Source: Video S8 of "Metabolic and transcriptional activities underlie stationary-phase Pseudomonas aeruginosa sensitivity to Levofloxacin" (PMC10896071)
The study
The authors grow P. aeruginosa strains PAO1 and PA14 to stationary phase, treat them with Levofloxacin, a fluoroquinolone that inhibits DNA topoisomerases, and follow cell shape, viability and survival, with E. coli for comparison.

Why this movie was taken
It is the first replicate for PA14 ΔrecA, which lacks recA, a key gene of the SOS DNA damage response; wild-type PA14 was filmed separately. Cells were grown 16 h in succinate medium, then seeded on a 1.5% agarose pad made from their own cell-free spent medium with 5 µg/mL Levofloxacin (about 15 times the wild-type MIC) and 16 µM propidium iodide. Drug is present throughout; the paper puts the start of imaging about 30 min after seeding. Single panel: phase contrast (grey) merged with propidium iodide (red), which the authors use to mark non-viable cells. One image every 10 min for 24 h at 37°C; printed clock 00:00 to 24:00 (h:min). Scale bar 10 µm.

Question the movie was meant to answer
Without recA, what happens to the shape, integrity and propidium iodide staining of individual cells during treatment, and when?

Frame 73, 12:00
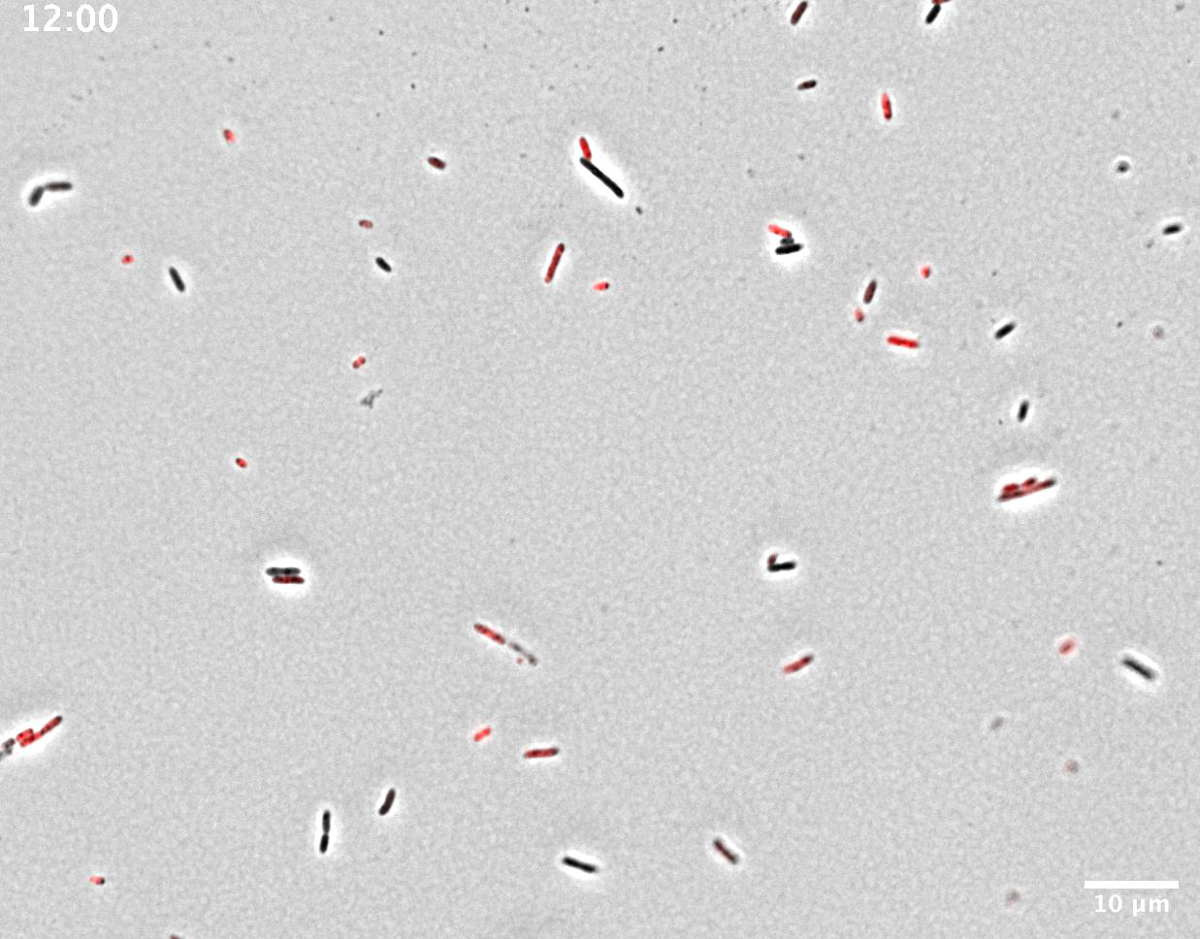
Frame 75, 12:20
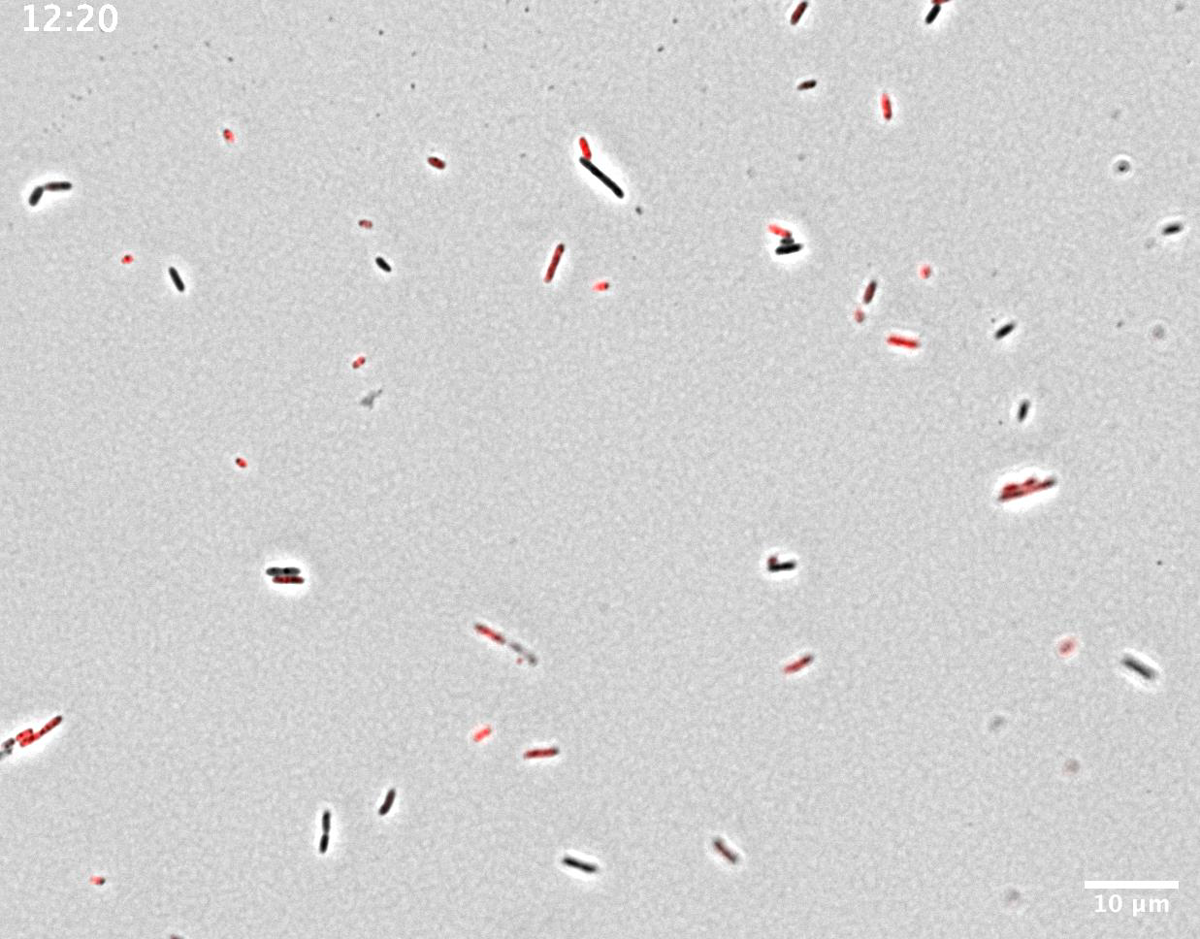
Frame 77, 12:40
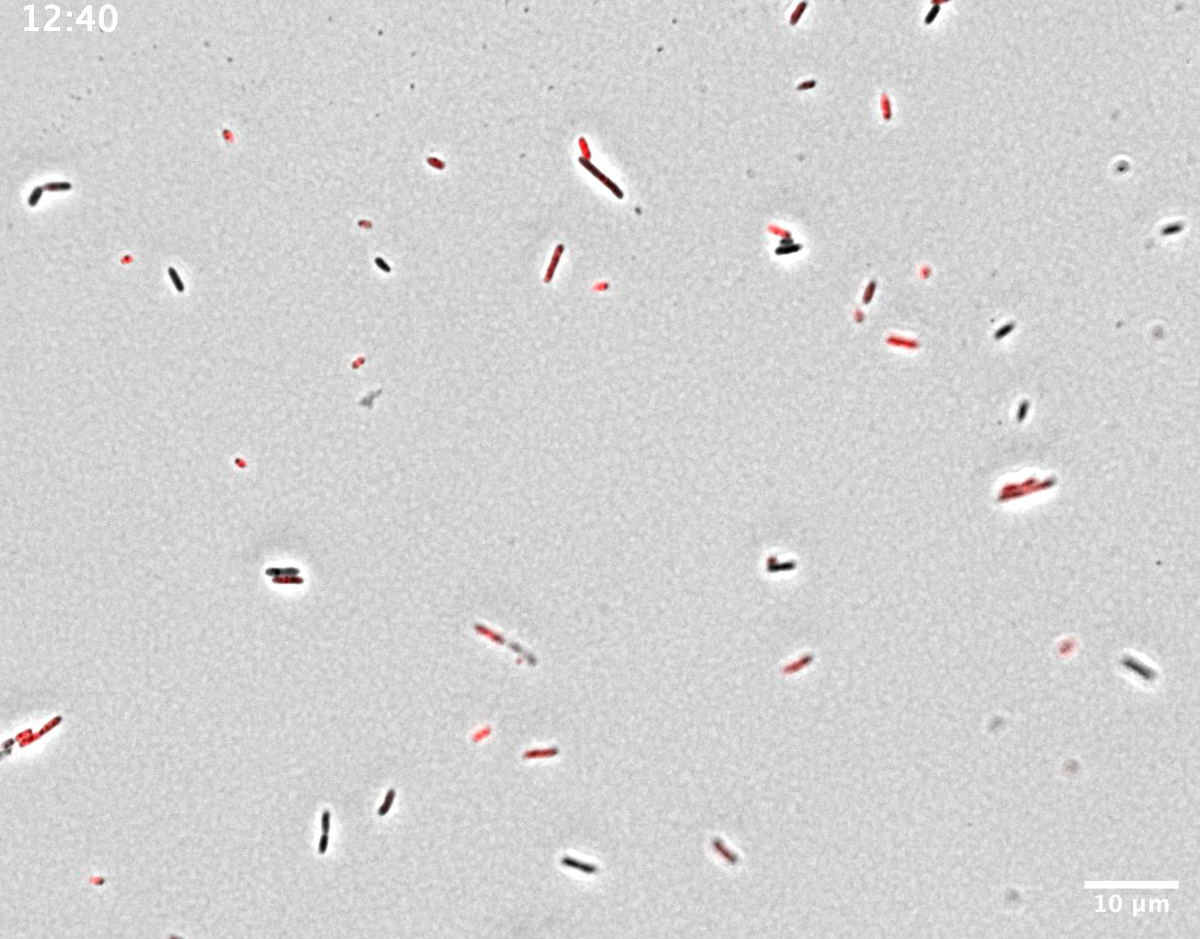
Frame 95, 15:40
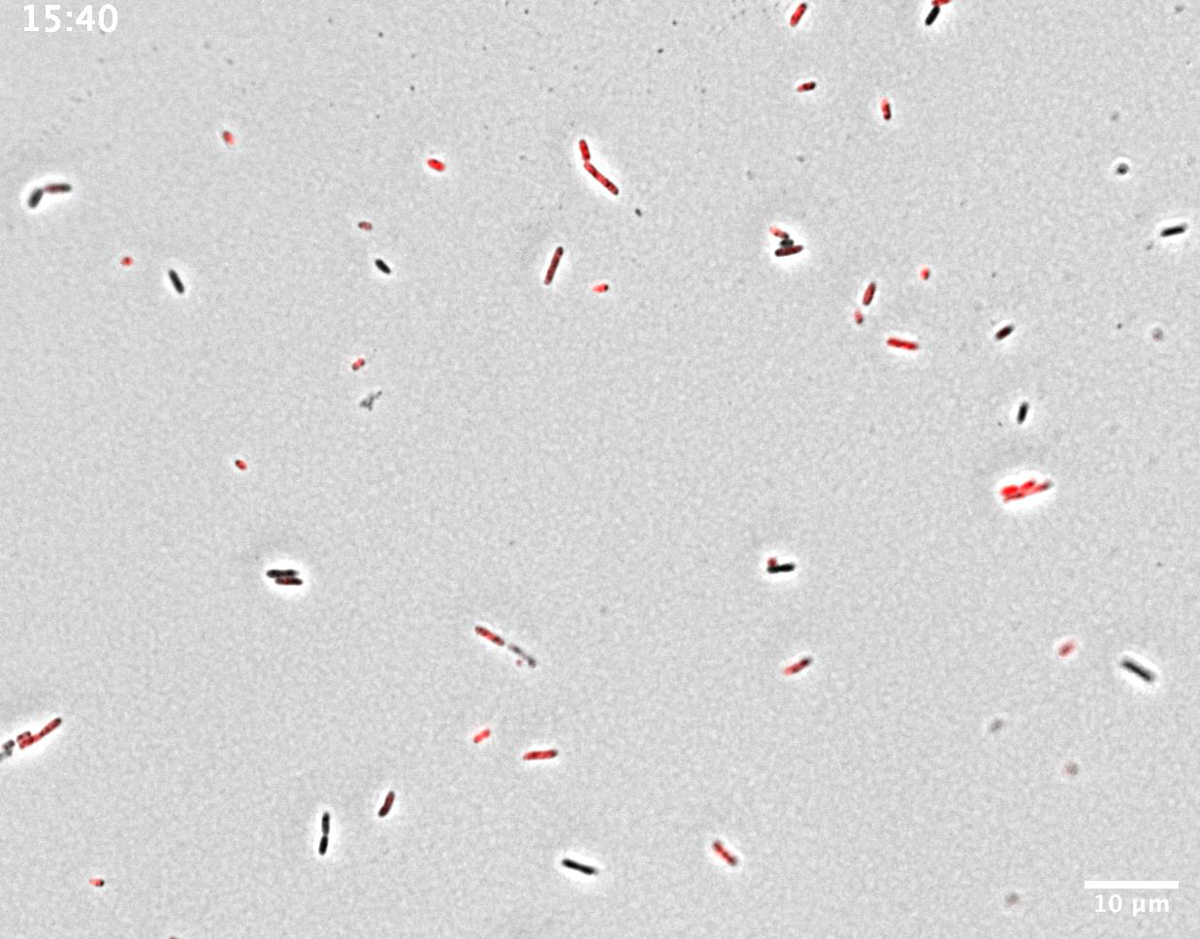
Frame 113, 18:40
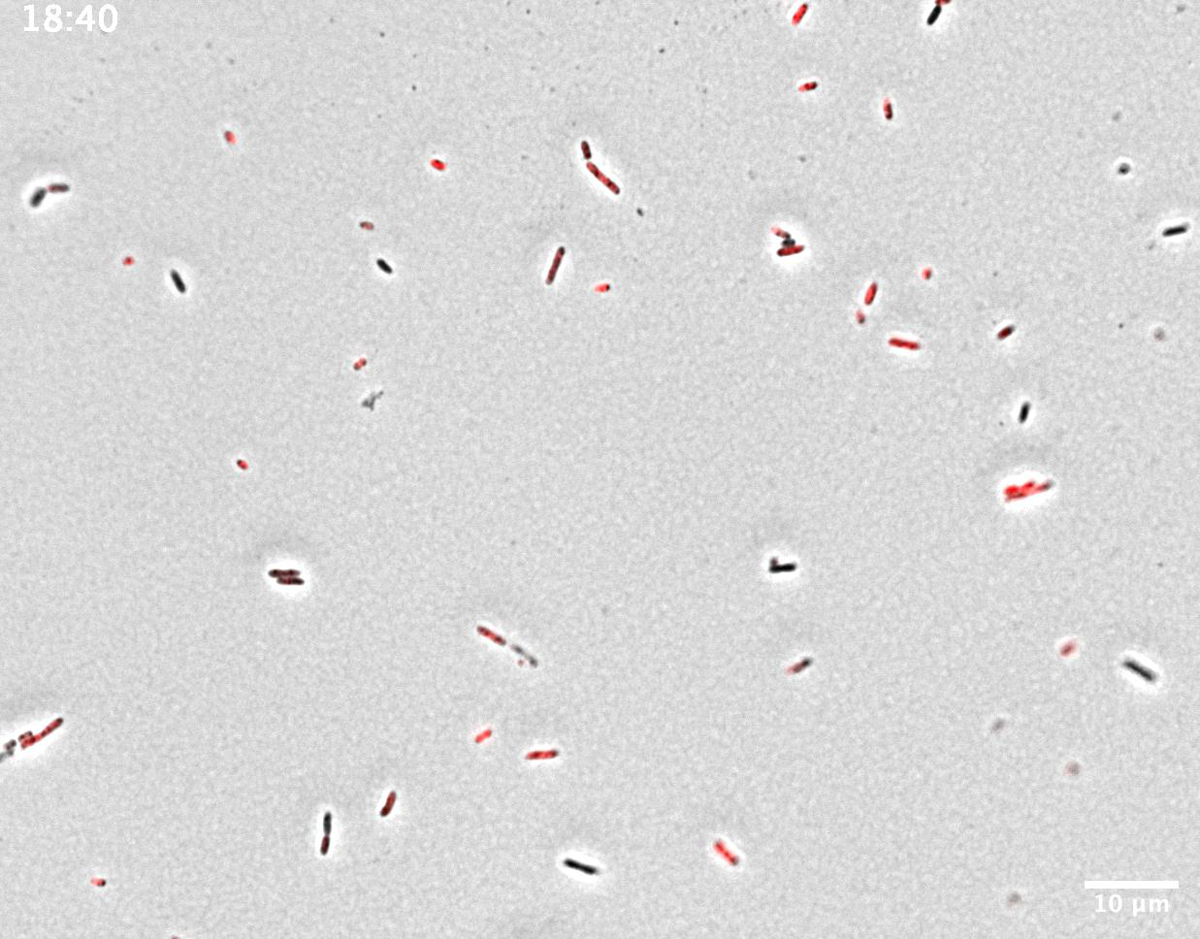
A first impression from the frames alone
Dead cells undergo a second, sudden event: they lose about half their propidium iodide hours after permeabilization. Seen: individual permeable cells lose roughly 40-60% of their signal within 10-20 min (about 11:40, 13:20, 15:50, 16:50, 18:40, 20:30 and 21:50), and some shorten at the same moment, while other stained cells stay steady. The delay after first staining is about 6 h for the undivided rod and for the short partner, but about 3 h for the side-by-side cell. Known: propidium iodide signal depends on nucleic acid left in the cell, and bleaching should be gradual and shared. Inference: death has at least two steps, first a membrane leak that holds DNA in, then a discrete wall or pole rupture, or nuclease access, that releases the chromosome. Stained-cell counts taken late would then miss dead cells.

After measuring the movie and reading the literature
Stained dying bacteria later shrink and abruptly dim
Hours after a red "dead-cell" dye starts to enter, 24 of 43 isolated levofloxacin-treated Pseudomonas PA14 cells abruptly lost a quarter or more of their red signal (typically about 40-50%), and in 20 of those 24 the loss coincided with the cell's largest sudden shortening; the cause is untested.

First, what could not be tested: these movies carry one dye and phase contrast, so no cause below is proven, and the nearest paper's body was not read.

The first reader noticed that already stained cells suddenly dim. The pixels agree. In PA14 ΔrecA under levofloxacin, propidium signal in a cell typically climbs for hours, then falls by about half, mostly within 10-20 minutes, and stays low. Each cell does so at its own time while neighbours stay steady, so focus, exposure and bleaching do not explain it.

The first reader said that some cells shorten at that moment. It is nearly the rule in PA14. Among isolated cells stained during filming, 24 of 43 in three movies stepped (7 of 12 here, 11 of 21 in replicate 2, 6 of 10 in wild type), and in 20 of the 24 the largest shortening, found without using the dye, fell within 30 minutes of the step. Median length ratios were 0.87-0.90 against 0.99-1.00 at other times. Some cells go against this: a pair that dims without measurable shortening, and a replicate-2 cell that dims gradually at constant length.

Two cells viewed closely show what may come before. The dark cytoplasm retreats from one or both poles inside a pale wall, refills them abruptly about when dye starts to enter, dye rises for hours, and finally the cell contracts and dims. Abrupt re-lengthening near onset was measured in only 15 of 43 PA14 cells, so this full sequence is not general.

Elsewhere, wild-type PAO1 shows the step in 7 of 22 cells, 5 with shortening, mixed with lysis. PAO1 ΔrecA nearly lacks it (2 of 17). E. coli dye drops (9 of 77) come without shortening in all but one.

The best reading, an inference, is staged envelope failure: a first leak admits water, ions and dye but holds macromolecules, which keep the wall stretched; a second opening releases that pressure and some dye-binding nucleic acid. The two-step idea thus survives. Whole-chromosome release is not supported, since the remaining signal keeps its profile and no cloud appears in five cells, though clipping could hide one. Nucleases, voltage-held dye and quenching stay open. The warning about late counts is not supported: stepping cells stay clearly red.

The paper scores cells at fixed times and does not report this in the text, Figs 2-3 or supplement passages read; supplementary figures S3-S4 were not viewed. Cytoplasmic condensation by fluoroquinolones is known (PMC8055701). What remains new, after a short search, is only the late, synchronous shortening and dimming. RNA, chromosome, wall and voltage labels would settle it.

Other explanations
1. Whole-chromosome release by wall or pole rupture (first reader), about 12%. For: sudden loss with contraction. Against: in 5 cells tested the remaining signal keeps a similar profile along the cell and a 4-10 px ring stays near 0 red. A dilute or clipped cloud would be missed, so not excluded. 
2. Nuclease access, about 13%. For: loss without a cloud. Against: would not by itself shorten the cell; may act together with rupture. Untested. 
3. Voltage-held dye released on depolarisation, about 8%. For: slow ramp at near full length. Against: in the two cells viewed staining starts as the cytoplasm re-expands and pales; no clear regrowth after staining. Untested. 
4. Quenching or altered dye environment on compaction, about 10%. Would also tie dimming to shortening; not excluded without a second label. 
5. Focus, exposure, bleaching or merge scaling, about 2%. Excluded as main cause by unshared timing and steady neighbours.

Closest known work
PMC8055701 (Wong et al. 2021; opened by search terms, but only reference-list passages came back; abstract opening read): fluoroquinolones and aminoglycosides cause cytoplasmic condensation through membrane damage and outflow of contents. Same: drug class, and probably the early stage with pale poles. Different, as far as read: late shortening synchronous with dye loss in already stained cells. Its body was not read, so it may contain more. 
Abstract openings only, not opened: PMC3869158 (E. coli cells that release GFP yet stay phase dark, after a bursting osmotic stress), PMC4834629 (explosive lysis of P. aeruginosa, a shattering endpoint), PMC5007472 (dynamic propidium staining in C. glutamicum), PMC8372035 (beta-lactam lysis mechanics). 
Left as new: only the hours-late, synchronous shortening and dimming.

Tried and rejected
Rejected: shared focus/exposure change; bleaching, which is slow and shared; chance coupling, since other windows of the same cells give length ratios of 0.993-0.997 in PA14. Not detected: extracellular dye cloud (5 cells). 
Against the reading: 19 of 43 PA14 cells show no step (some were still brightening at the end); 4 of 24 steps are not coincident with the largest shortening; pair at (277,574) dims at length ratio 0.98; (602,515) dims gradually without shortening; re-lengthening in 15 of 43; PAO1 ΔrecA nearly lacks the step (2 of 17). 
Late counts missing dead cells: not supported, as stepping cells usually keep about half their signal; a few small objects stained from the start do fade to very low levels. 
The step test also catches fast early decay in cells stained from the first frames, so statistics use cells stained during filming; some PAO1 and E. coli steps are tracking loss or noise. The 0.75 cut is my choice.

